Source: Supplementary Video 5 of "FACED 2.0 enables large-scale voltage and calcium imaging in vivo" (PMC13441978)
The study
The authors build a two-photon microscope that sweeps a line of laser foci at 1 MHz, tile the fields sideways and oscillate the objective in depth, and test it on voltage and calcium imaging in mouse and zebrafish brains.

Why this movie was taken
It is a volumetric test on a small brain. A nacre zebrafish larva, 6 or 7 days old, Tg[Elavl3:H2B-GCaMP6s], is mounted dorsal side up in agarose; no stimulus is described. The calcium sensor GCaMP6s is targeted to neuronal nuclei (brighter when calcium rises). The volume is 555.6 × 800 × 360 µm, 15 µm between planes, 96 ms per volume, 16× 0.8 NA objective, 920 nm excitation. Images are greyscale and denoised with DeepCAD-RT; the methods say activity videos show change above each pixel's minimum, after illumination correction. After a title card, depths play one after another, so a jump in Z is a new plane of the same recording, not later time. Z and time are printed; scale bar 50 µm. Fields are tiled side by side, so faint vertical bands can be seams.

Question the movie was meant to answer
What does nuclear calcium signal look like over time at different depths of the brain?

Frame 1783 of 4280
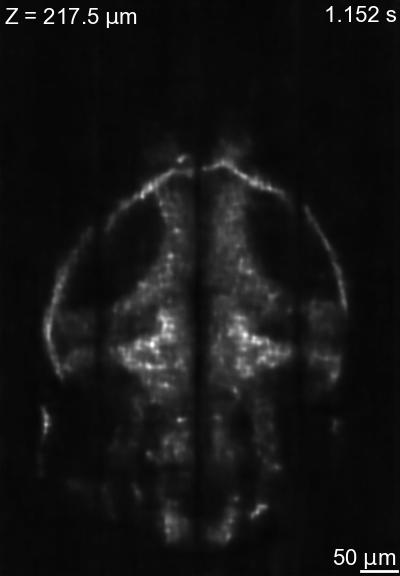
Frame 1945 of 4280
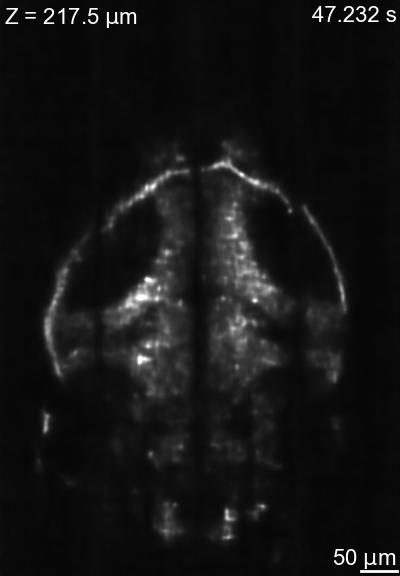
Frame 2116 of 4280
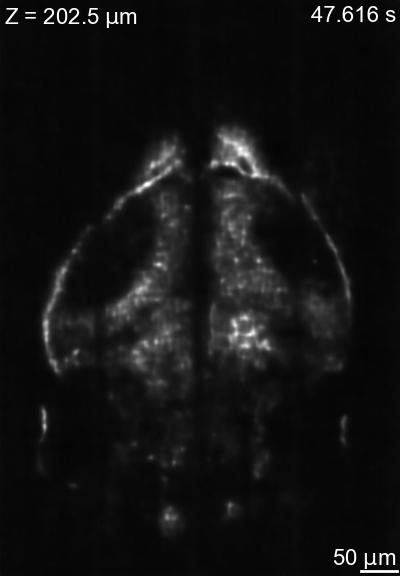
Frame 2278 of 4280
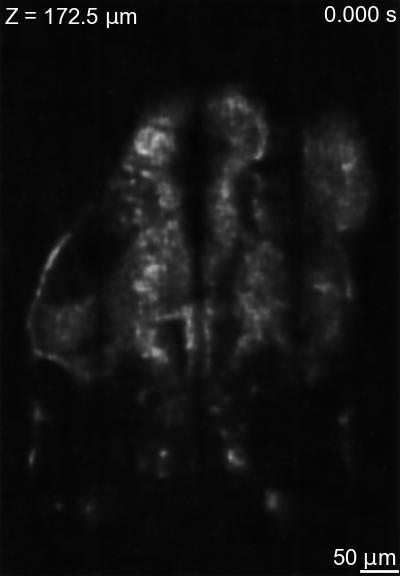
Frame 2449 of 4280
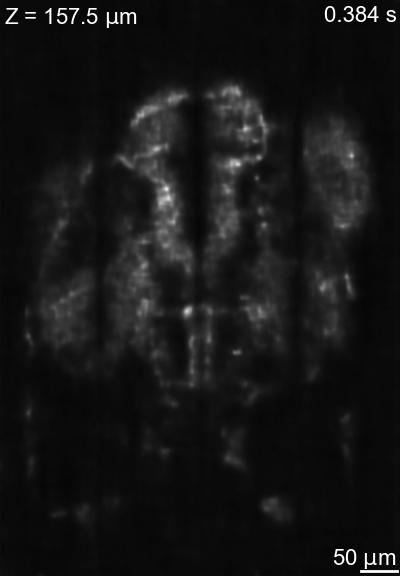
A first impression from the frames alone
A late tectum-midbrain event that leaves out the hindbrain. In the frames, both tectal bands are much brighter at 47.2 s (frame 1945) than at 15.0 s (frame 1833). The notes put the rise between 43 and 47 s, while the probable cerebellum or anterior hindbrain groups change much less. The weaker thalamic column at 157.5 µm brightens at the same clock time (2566 to 2611). The earlier shared episodes did recruit hindbrain, so this is a different combination of regions. Inference: a spontaneous sensory or arousal-like event that does not engage the motor network, or the sensory start of a later motor event cut off by the end of the recording.

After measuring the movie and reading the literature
Late midbrain surge, but hindbrain partly joins in
In the last few seconds of one recording, nerve cells in both halves of a larval fish's visual midbrain brighten while most of the upper hindbrain stays quiet, but a small cluster in the left lower hindbrain switches on too, so the hindbrain is not left out.

The tests that would settle the cause could not be run: no eye or tail record, no atlas registration, no raw data, every 8th frame only. This is one event in one larva, followed for two or three samples before the recording ends.

What is seen: in the last few seconds both tectal bands brighten. All 8 tectal regions measured rise, 4 of 8 by the largest step of their record, most strongly at 217.5 um (+0.43 left, +0.45 right). The right thalamic column joins at 157.5 um and the left does not. Paired posterior-lateral patches about double at 127.5 um; what they are is unknown. Cerebellum and dorsal hindbrain behave differently: 0 of 4 regions has its largest rise then, whereas the opening burst raised 70-81% of bright cerebellar spots at 217.5 um. Shift, depth and gain explain under 6% of the change, although a plane-wide part of about +0.10 at 217.5 um is possible.

The title claims too much. A left ventral cluster behind the midbrain, probably hindbrain, rises in 3 of 3 planes while its right partner does so in 0 of 3. In three deeper planes more tissue brightens behind than in front. At 202.5 um the tectum-cerebellum contrast is weak, and at 232.5 um hindbrain spots rise more often than left tectal ones. 'Most dorsal hindbrain and cerebellum change little' is as far as the counts go.

The ventral clusters take turns, left about 20 s, right about 32-36 s, left again from about 44 s. Slow left/right alternation of hindbrain turning circuits, and separate tectal and hindbrain assemblies, are established (PMC9940913). A gaze-like switch is therefore one possible reading, but it is inference: the right tectum rises at 3 of 3 switches, the left at 1 of 3, and several regions correlate the wrong way. A sensory event with no motor part is not shown, and a truncated start of a larger event is not excluded.

The source paper shows this recording as a time-coloured projection and notes temporally distinct clusters, without regional analysis in the passages read. The other zebrafish movie, 0 of 1, does not reproduce the pattern and truncates the hindbrain. Modest interest: one new instance of a known kind.

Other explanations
Shares below divide the possible causes; none is tested.
1. Sensory or arousal-like event without motor engagement (first reader), about 20%. For: cerebellum and dorsal hindbrain quiet, 0 of 4 ROIs. Against: left ventral cluster active in 3 of 3 planes; no stimulus or arousal measure.
2. Start of a larger motor event cut off by the end, about 20%. For: 2-3 samples and a slow nuclear sensor. Against: the opening burst is dominated by cerebellum and hindbrain (70-81% of cerebellar spots at 217.5 um), and mid/late spot changes are r -0.46, a value inflated by decay.
3. Independent regional fluctuations that happen to coincide, about 20%. For: tectal sides come and go separately before (217.5 um left v right r 0.22 without the last two points). Against: simultaneous maxima in several regions; no chance level computed.
4. Hunting-like eye convergence with nucleus isthmi, about 5%. For: isthmic and tectal activity with spontaneous convergences (PMC6557330). Against: patches not registered (could be isthmus, torus or ganglia), eyes not tracked.
5. Response to uncontrolled light, about 10%. No stimulus described; untestable.
6. Motion, focus, gain or denoising edge, about 5%. Shift, depth and gain explain <6% and other regions fall in the same frames; a denoising edge effect itself was not tested.

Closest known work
Nearest: PMC9940913 (opened). Same: spontaneous assemblies in whole larval brains, with tectum, diencephalon, cerebellum and turning region separable, and left/right turning region antiphasic with about 15 s dwell. Differs: model-based long recordings; this particular combination not seen in the passages read. Left as new: only one cut-off instance of bilateral tectum plus right thalamus plus posterior-lateral patches with a left ventral cluster.
PMC6021757 (opened): review of spontaneous tectal assemblies, some preceding turns. Differs: tectum only.
PMC6557330 (opened): isthmus, tectum and oculomotor activity with spontaneous convergent saccades. Differs: eyes tracked, visual stimuli.
PMC6783268 (opened): pretectal hunting-initiation cells projecting to ipsilateral tectum or contralateral ventral hindbrain. Differs: identified cells and behaviour.
PMC13541626 (opened): light-evoked tectal group and stimulus-independent hindbrain burst group. Differs: tectal group evoked.
PMC5608914, PMC8260785 (search openings only): self-oscillating hindbrain saccade population; timing of spontaneous saccades.

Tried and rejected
Shift, depth and gain as causes: rejected. Plane-wide brightening as full cause: rejected, though up to about +0.10 may be shared. A strictly front-of-brain event: rejected. 'Hindbrain alternation drives tectum' as a general account: not supported, left tectum joins 1 of 3 switches and several ROIs correlate the wrong way. Strong left-tectum event outside 217.5 um by spot count: not supported (10% at 232.5, 15% at 247.5 um). The 7.5 um rise was set aside because other bright pixels there rise too (a check plot). Not run: chance level for coincident maxima, full-frame onset order, raw traces, correlation clustering of nuclei.

